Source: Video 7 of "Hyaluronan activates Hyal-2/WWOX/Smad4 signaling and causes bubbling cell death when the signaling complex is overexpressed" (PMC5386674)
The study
The authors treat cultured cells with high molecular weight hyaluronan (HA) and test, partly by time-lapse three-protein FRET microscopy, whether the proteins Hyal-2, WWOX, Smad4 and p53 signal to one another.

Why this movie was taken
It is one of a set comparing different constructs. Human prostate DU145 cells were transiently transfected with ECFP-Smad4, EGFP-Hyal-2(as) (an antisense construct against Hyal-2) and DsRed-monomer-WWOX, cultured overnight, then given HA (25 µg/ml). If it is Video 8, the constructs are ECFP-Smad4, EGFP-Hyal-2(-sp) (cytosolic, no GPI anchor) and DsRed-monomer-dn-WWOX (dominant negative). Single panel: false colour shows FRETc (called FRET concentration), from black/purple (0) to yellow/white (47000 gray value). No bright field is shown. Coloured circles are regions of interest. The authors note that floating dead cells can give false signal in these movies. The legend says one picture per 20 min; the printed clock, apparently min:s, runs from 00:12.9 to 1440:12.9 over 97 frames (about 15 min each). Scale bar 50 µm.

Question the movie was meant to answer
In HA-treated cells carrying these constructs, is there a FRET signal, and does it change over time, inside or outside the circles?

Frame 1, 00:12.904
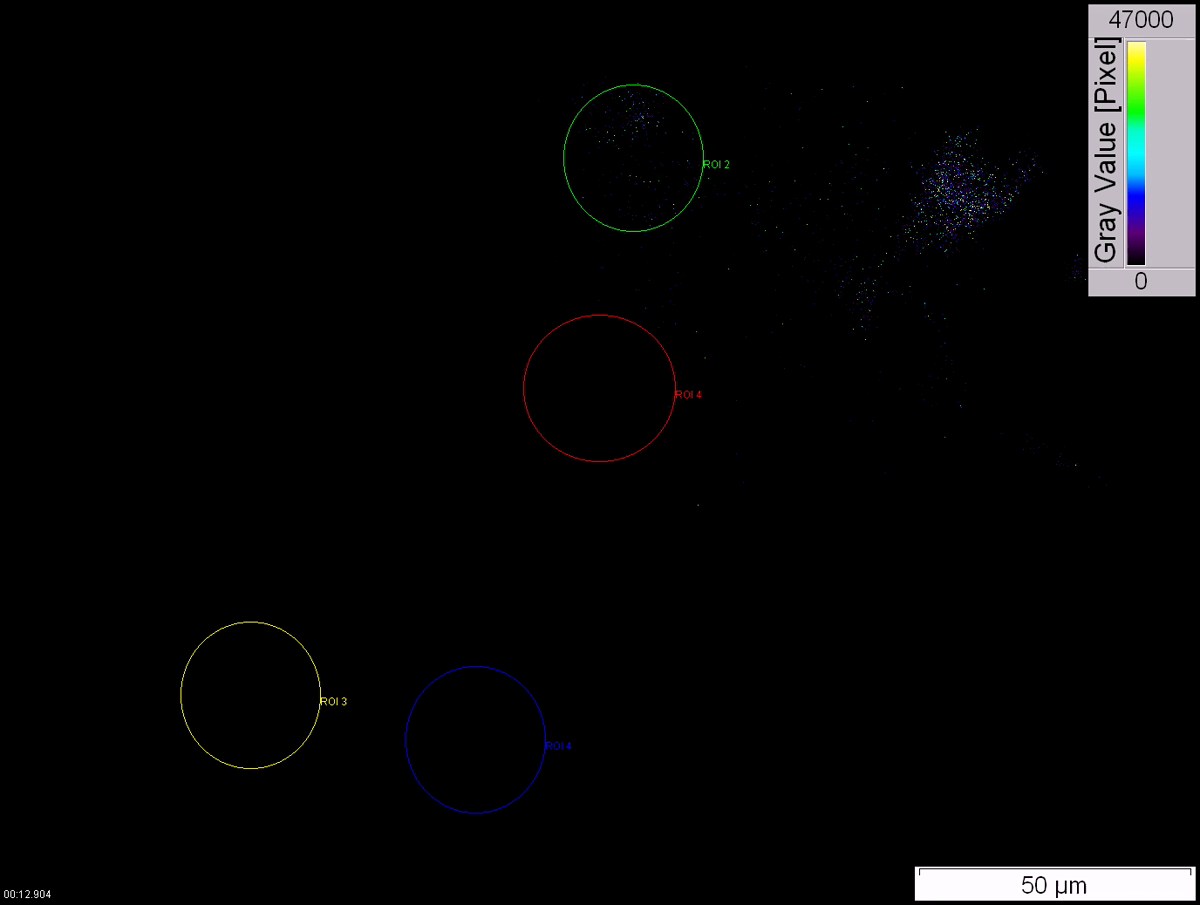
DU145 prostate cells carry three fluorescent constructs meant to test whether hyaluronan drives Hyal-2, WWOX and Smad4 together. Hyal-2 is normally a GPI-anchored hyaluronidase at the cell surface. In the authors' model, HA binding lets it recruit the adaptor and tumour suppressor WWOX, and then Smad4, the shared partner of TGF-β-activated Smads, and the complex moves to the nucleus to control transcription. If the three tags come within a few nanometres, energy can pass from ECFP through EGFP to DsRed, and FRETc should rise. If this is the antisense movie, Hyal-2 should be depleted and the relay weakened; in the alternative, Hyal-2 is cytosolic and WWOX is dominant negative.

At the start, FRETc is low and patchy. One cell-sized patch, about 20–25 µm across and outside every region of interest, has scattered positive pixels and a tapering extension, probably an adherent cell or small group. ROI 2 holds only a few weak speckles; the other three regions are essentially empty, so any cells there have no detectable FRETc. Such isolated pixels may be weak pairing or residual bleed-through and noise in a brightly expressing cell. Without bright field, a dead cell cannot be excluded, nor can signal be assigned to nucleus or cytoplasm. This is the baseline for any HA response.

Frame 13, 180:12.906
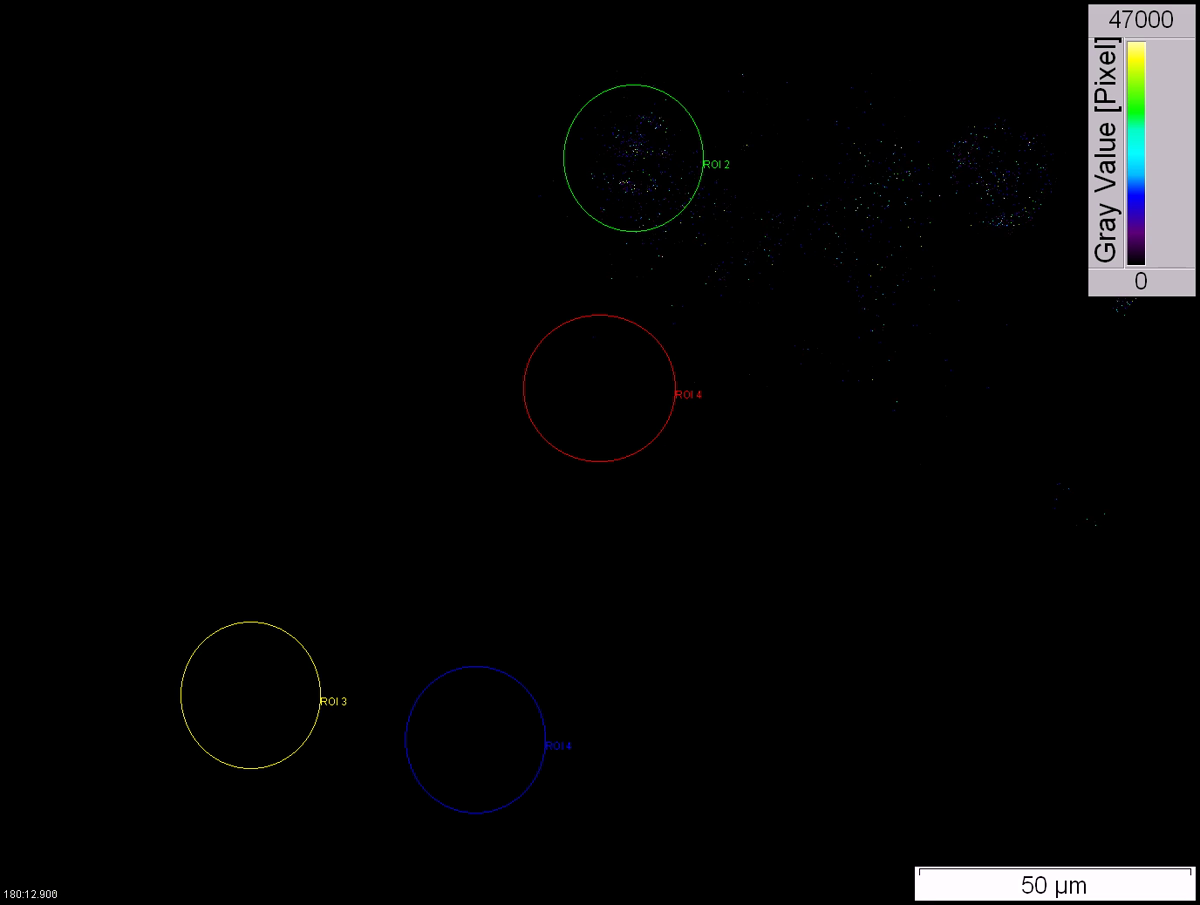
The HA-treated cells have not built up a strong Smad4/Hyal-2/WWOX relay over about three hours; the clearest change is a loss of FRETc. Within the first 15 minutes the brightest cell or group gave up its dense, tapering outline for a ring just under 20 µm across around a dark centre, displaced by roughly 10 µm. The ring opened into a crescent by 30–45 minutes, drifted about halfway back, and thinned to a sparse, rounded patch of similar width. Probably the cell retracted and rounded, or a loosely attached or dying cell rolled or shifted; the size of the jump favours poor attachment. Fewer close-packed tags would also lower FRETc, but so would tilting out of focus. This weakens my earlier reading of a stably adherent cell. In other work the endogenous complex reaches nuclei within 20–40 minutes of HA (PMC5138198); here the brightest cell shows a dark centre at that time.

In ROI 2, speckles gathered into a roughly cell-sized cluster, denser than at the start, so field-wide bleaching alone does not explain the loss. That gain is weak and dips midway, so it is at most slight pairing, not a sustained HA response. The other three regions remain empty, which fits a disabled relay but equally untransfected or absent cells.

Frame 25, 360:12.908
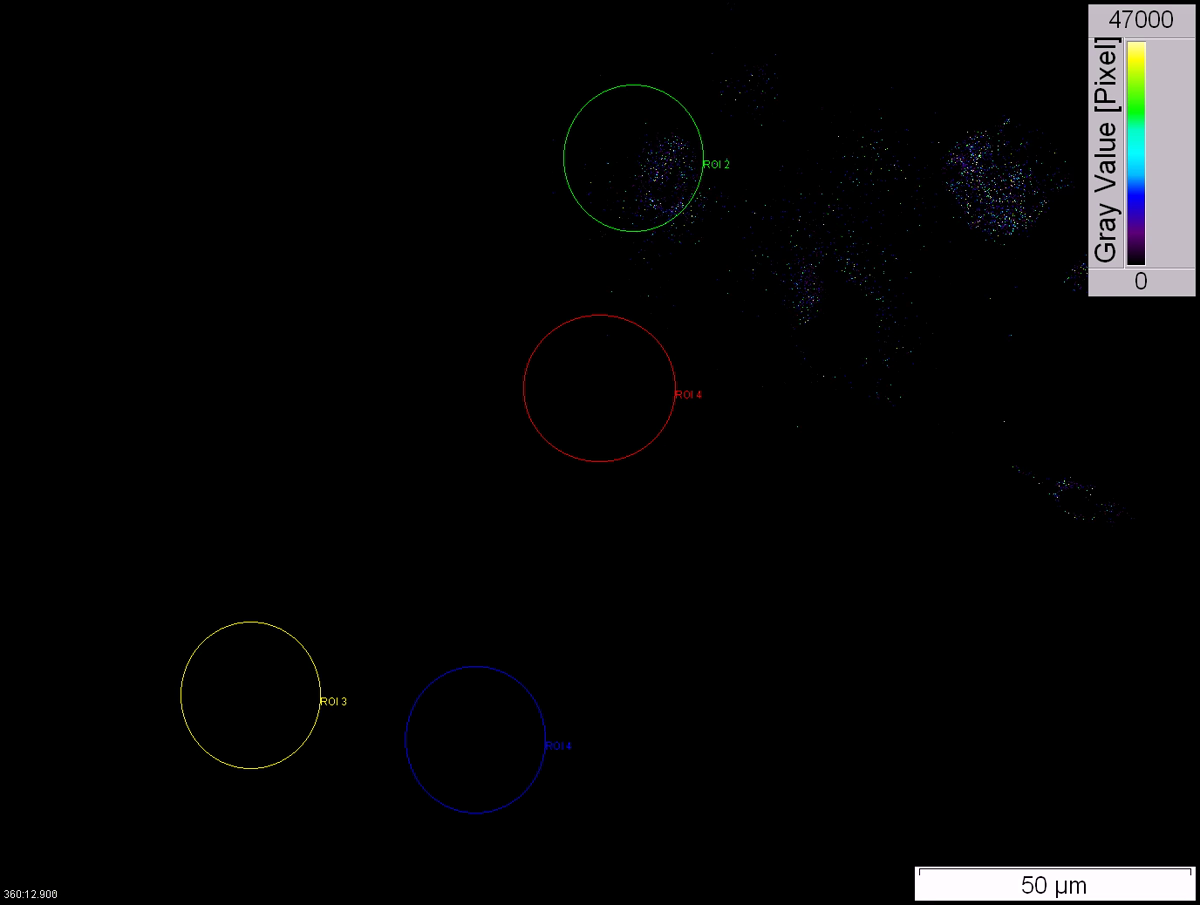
The cells, inside and outside ROI 2, are now gaining FRETc, so the earlier loss was not permanent. The rounded cell that had thinned out refills gradually, mostly in the second half of the interval, while staying about 18 µm wide. Its tags may be pairing more, but continued expression of the transfected proteins, further rounding or a return to focus could raise the signal too. This recovery argues against bleaching or steady disintegration, though not against a dying, rounded cell.

Between this cell and ROI 2, diffuse speckles resolve into a compact cluster and an arc beside a dim area, and a narrow, elongated cell farther away becomes detectable around a small dark centre. These gaps may be nuclei, which would place the weak signal in cytoplasm.

The ROI 2 cell moves roughly 6–7 µm toward its neighbours, and from about an hour in its weak signal is one and a half to two times as dense as before, with dips between frames. The fixed circle will increasingly mix this gain with migration. The other three regions stay empty. Several cells rising together could reflect a late HA response, but equally expression or focus.

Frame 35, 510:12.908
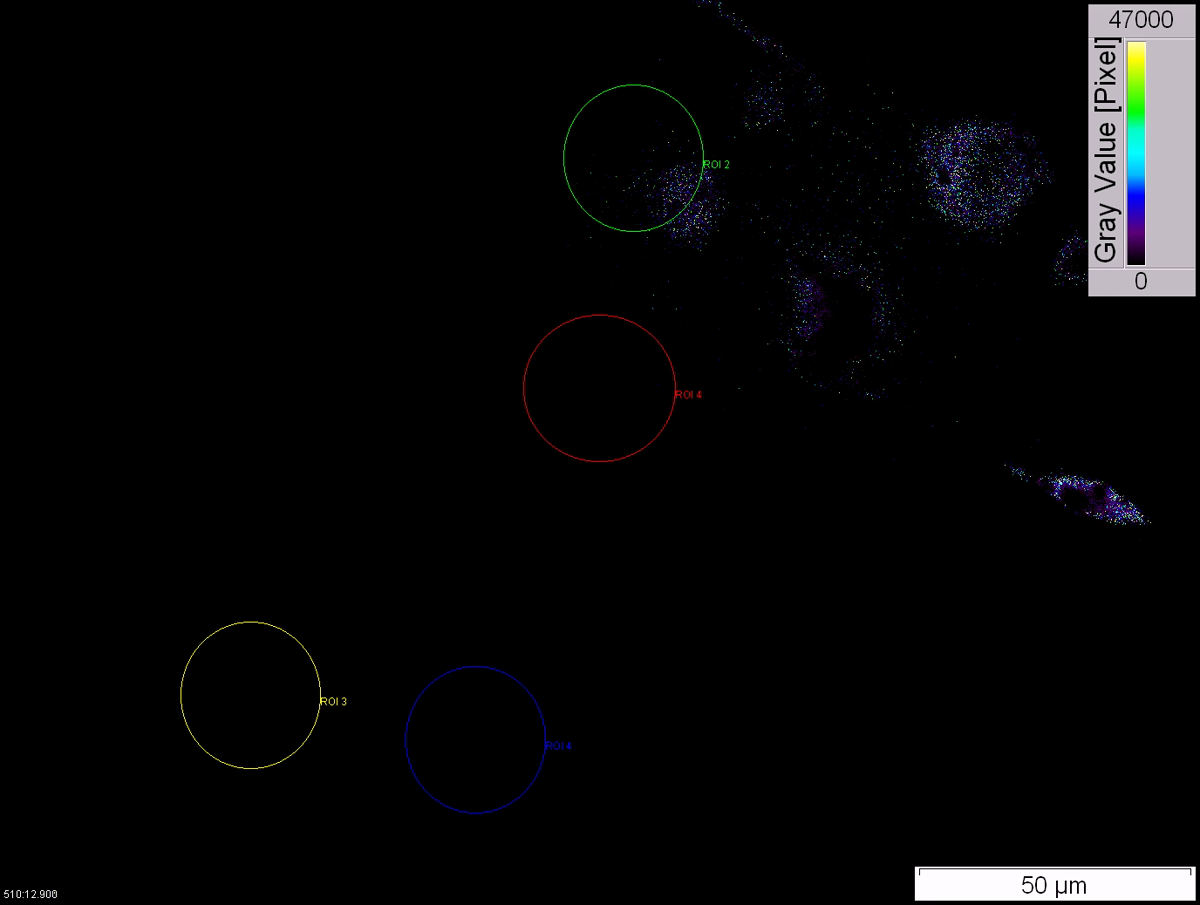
The narrow, elongated cell is now the clearest gainer of FRETc. Its signal builds gradually, then jumps at the end, concentrated along its edges and toward one pointed end around dark gaps that are probably nuclear or vacuolar. Its tags may be pairing more in the cytoplasm, away from the nuclear destination of the authors' model, but accumulating constructs or cell thickening could do the same.

The rounded cell widens from about 18 to 22 µm and shifts a few micrometres toward its neighbours, its signal becoming denser on that side. This weakens my rounding explanation and fits respreading of a living cell, though not decisively. The central cell's arc closes into a ring around a nucleus-sized gap, and a thin process appears beyond ROI 2.

The late, simultaneous rise of low-value pixels in several cells could partly be focus or detection. The ROI 2 cell has migrated about 5–6 µm and straddles the circle, which will under-report it; the other regions remain empty.

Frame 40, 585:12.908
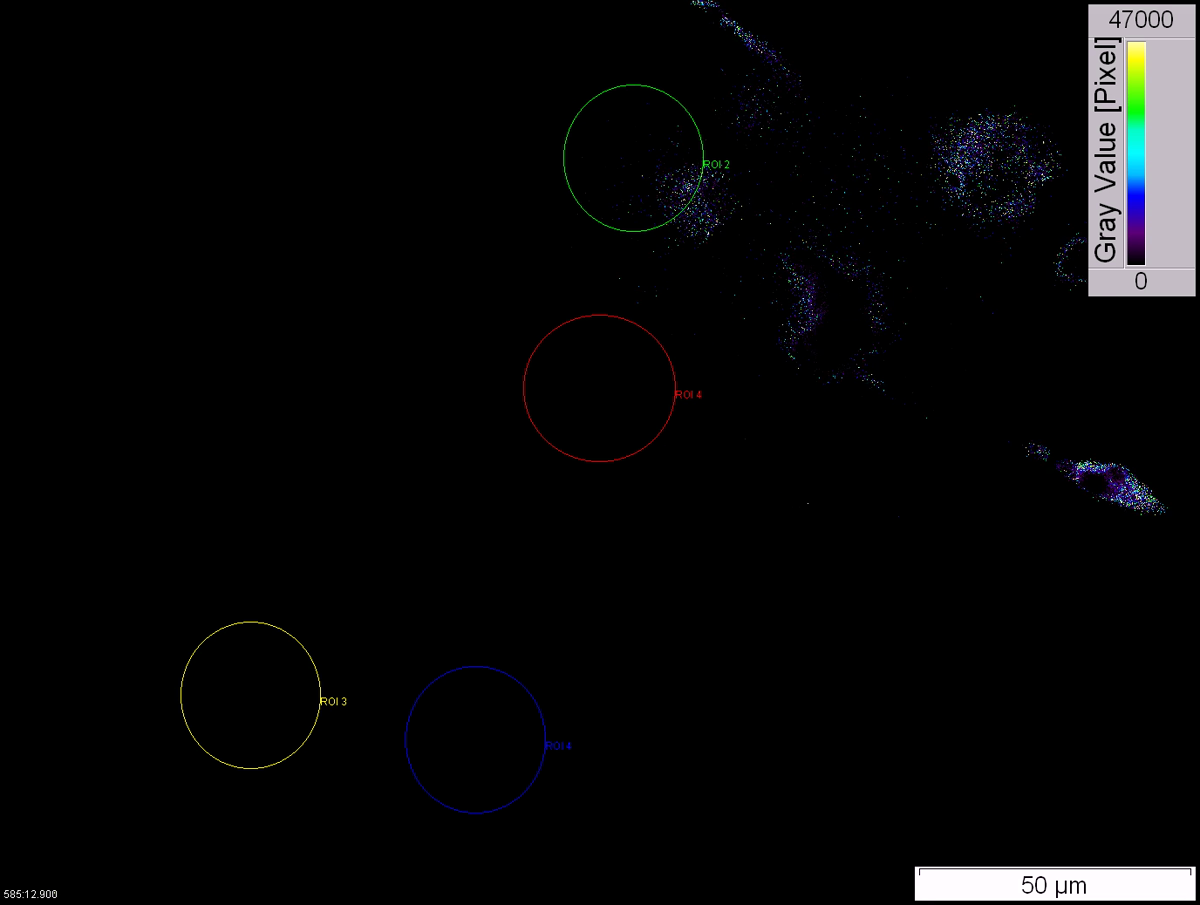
The elongated cell shifts and keeps the strongest FRETc in the field, now with more mid-to-high values along one edge and at its pointed front. Its body moves about 4 µm, much of it sideways to its long axis in the last 15 minutes, and the trailing process follows; the central ring cell hardly moves, so this is the cell's own movement rather than stage drift. The signal still surrounds dark gaps, suggesting cytoplasmic pairing or crowded constructs, with no sign of the nuclear delivery in the authors' model. Thicker cytoplasm at the edges and front could also raise it.

The process beyond ROI 2 becomes denser, most clearly late in the interval, probably as an extension thickens or comes into focus. The rounded and ROI 2 cells fluctuate without a further gain. The low-value fill I saw rising in several cells fell back at once, which favours detection or focus for that part. Even so, every detectable cell stays well above its level of the first hours. This rise is field-wide and slow, so continuing expression or focus explains it as readily as HA. The ROI 2 cell still straddles its circle, and the other regions remain empty.

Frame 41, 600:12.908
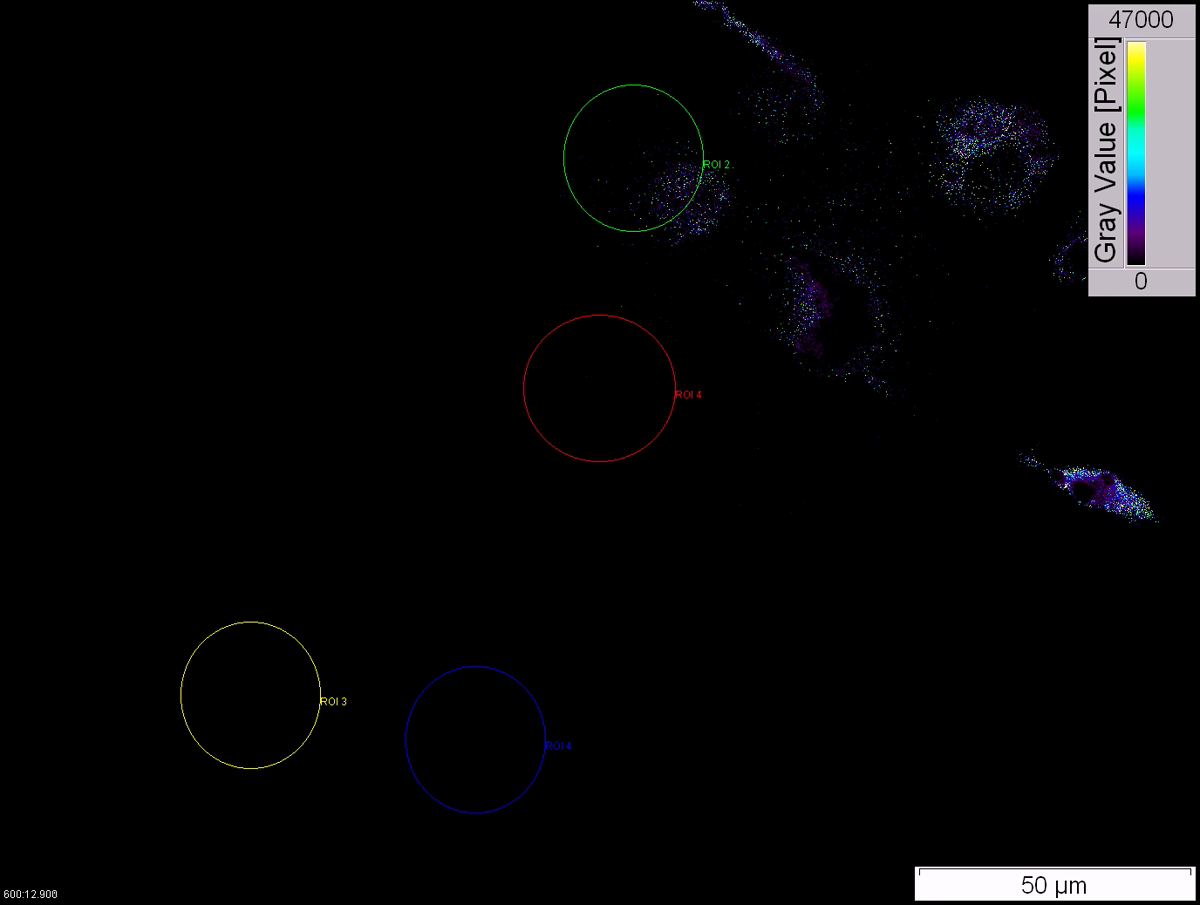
The transfected cells' weak FRETc now looks more clearly cytoplasmic. In the rounded cell, signal gathers into a dense cap on the side away from the central cell, leaving a dim gap about 10 µm across that is probably its nucleus. The cap could be thick perinuclear cytoplasm packed with tagged proteins, so uneven cell thickness may explain it as well as pairing does. Neither this gap nor the central cell's fills, so Smad4/WWOX delivery to the nucleus still has no support.

Low-value signal reappears together in the central cell's crescent, the elongated cell's interior and the process beyond ROI 2, which also becomes traceable farther toward its neighbours. Because a similar shared rise soon faded, detection or focus remains likelier than a synchronized HA response. The elongated cell keeps the strongest FRETc but its front slips back 1–2 µm, so its advance was not sustained. The ROI 2 cell changes little, and the other regions stay empty.

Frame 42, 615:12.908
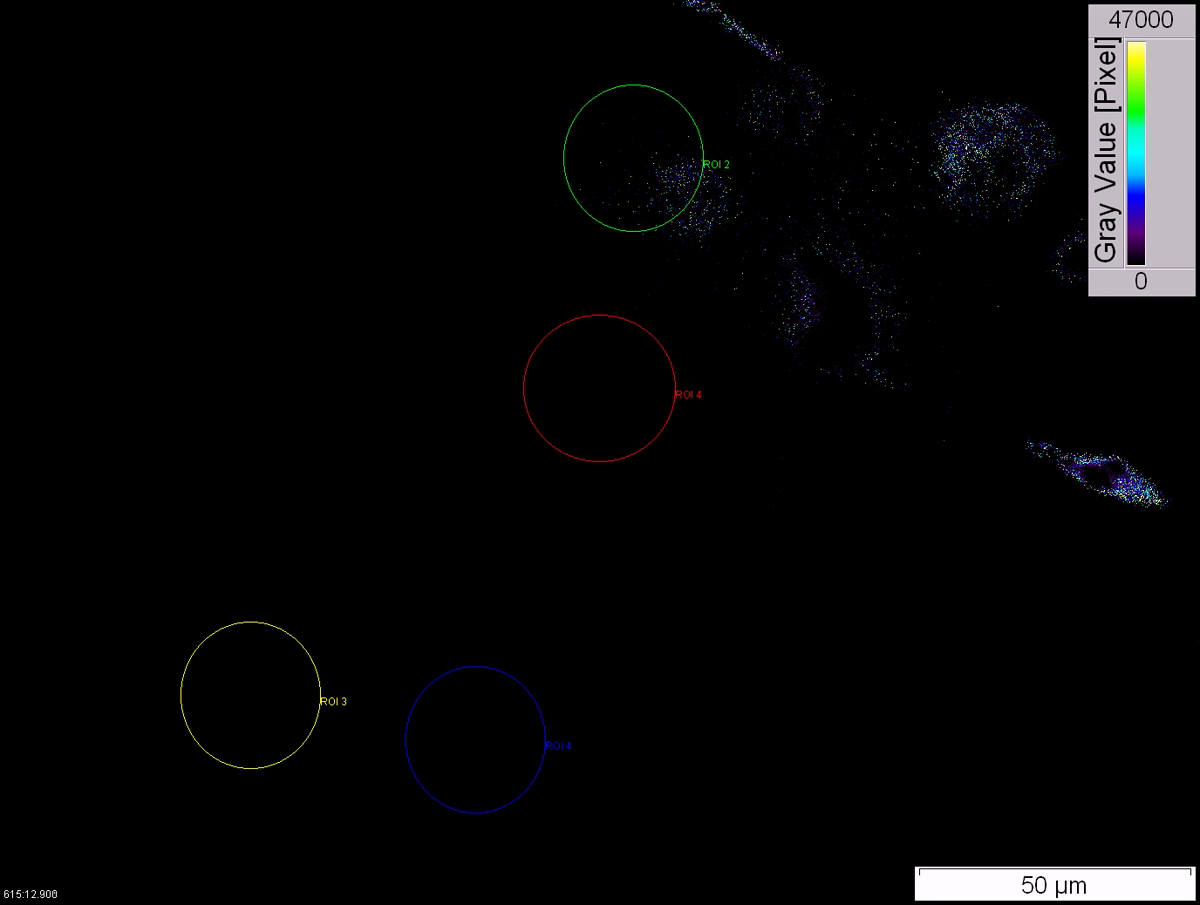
The transfected cells lose the low-value FRETc that had just appeared, most clearly in the central cell's crescent and the near end of the process beyond ROI 2. Its second shared rise and fall within a frame or so again points to detection or focus, because protein complexes in separate cells are unlikely to form and dissolve in step. The process may also have thinned or retracted at that end.

The rounded cell redistributes its signal toward the side facing its neighbours, and scattered pixels narrow the dim gap. This makes my nuclear reading of that gap less secure. Shifting cytoplasm or a different focal plane probably explains it better than Smad4/WWOX entering a nucleus, as no compact nuclear signal forms.

The elongated cell shifts about 2–3 µm, partly sideways to its long axis, while the central cell stays put, so it is still motile. It keeps strong signal at its front and edges around persistent dark gaps. The ROI 2 cell shows no clear gain, and the other regions stay empty.

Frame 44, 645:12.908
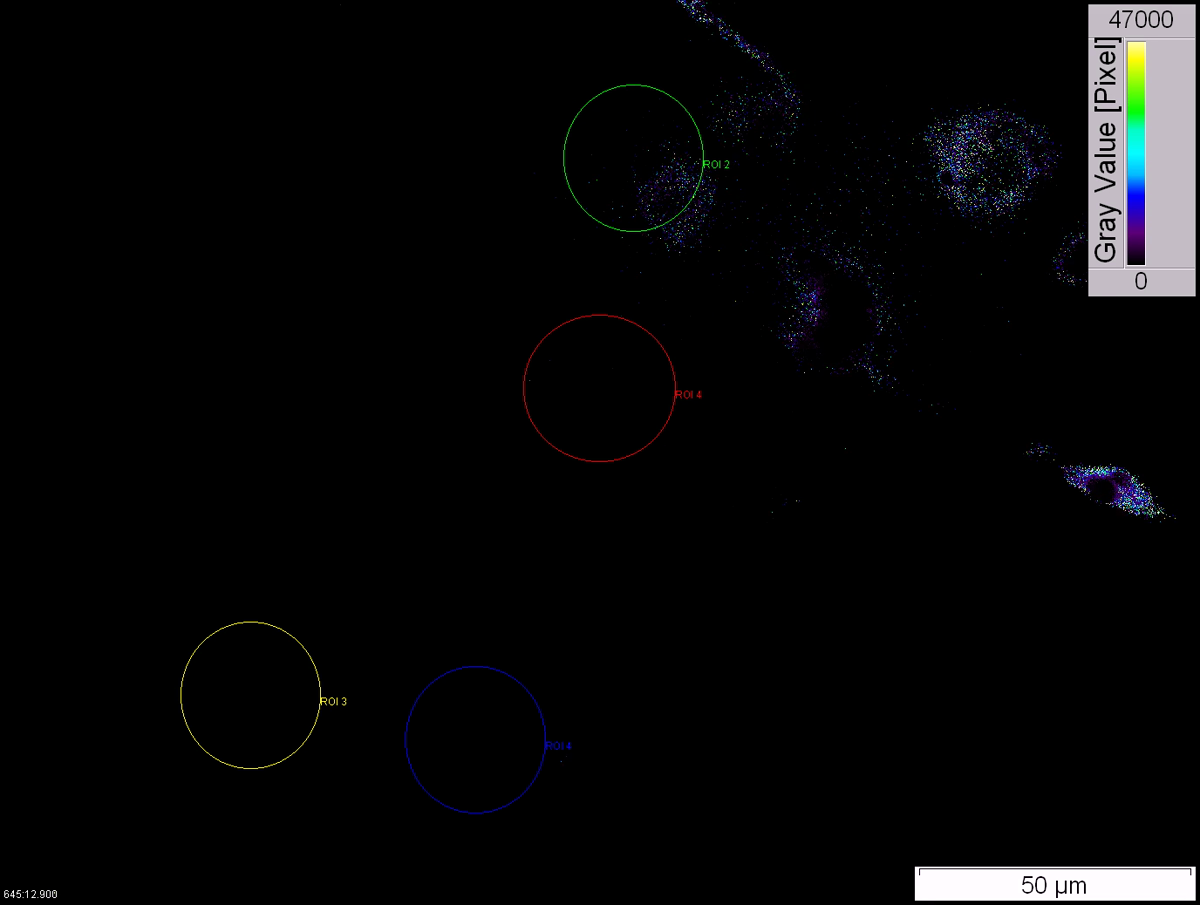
The elongated cell appears to draw in its rear as it shifts. Its body moves about 2 µm sideways and becomes more compact, while a faint patch of the trailing process stays behind. Only scattered signal links the two midway, and by the end a gap of a few micrometres separates them; the link has dropped out and returned before, so it probably thinned below detection rather than broke. FRETc stays strongest along one edge and at the front, and low values around a rounded, roughly 5 µm gap could be thicker cytoplasm as well as closer tags.

Beyond ROI 2, the process now runs into a curved cell edge that has shifted about 3 µm toward the circle, so it probably belongs to that cell. The ROI 2 cell also moves about 2 µm back into its circle; any rise measured there may be migration, not HA-induced pairing.

The rounded cell's dim gap reopens and then partly fills with scattered pixels. Such fluctuation fits moving cytoplasm or focus better than nuclear Smad4/WWOX delivery. The other three regions show no cell-sized signal.

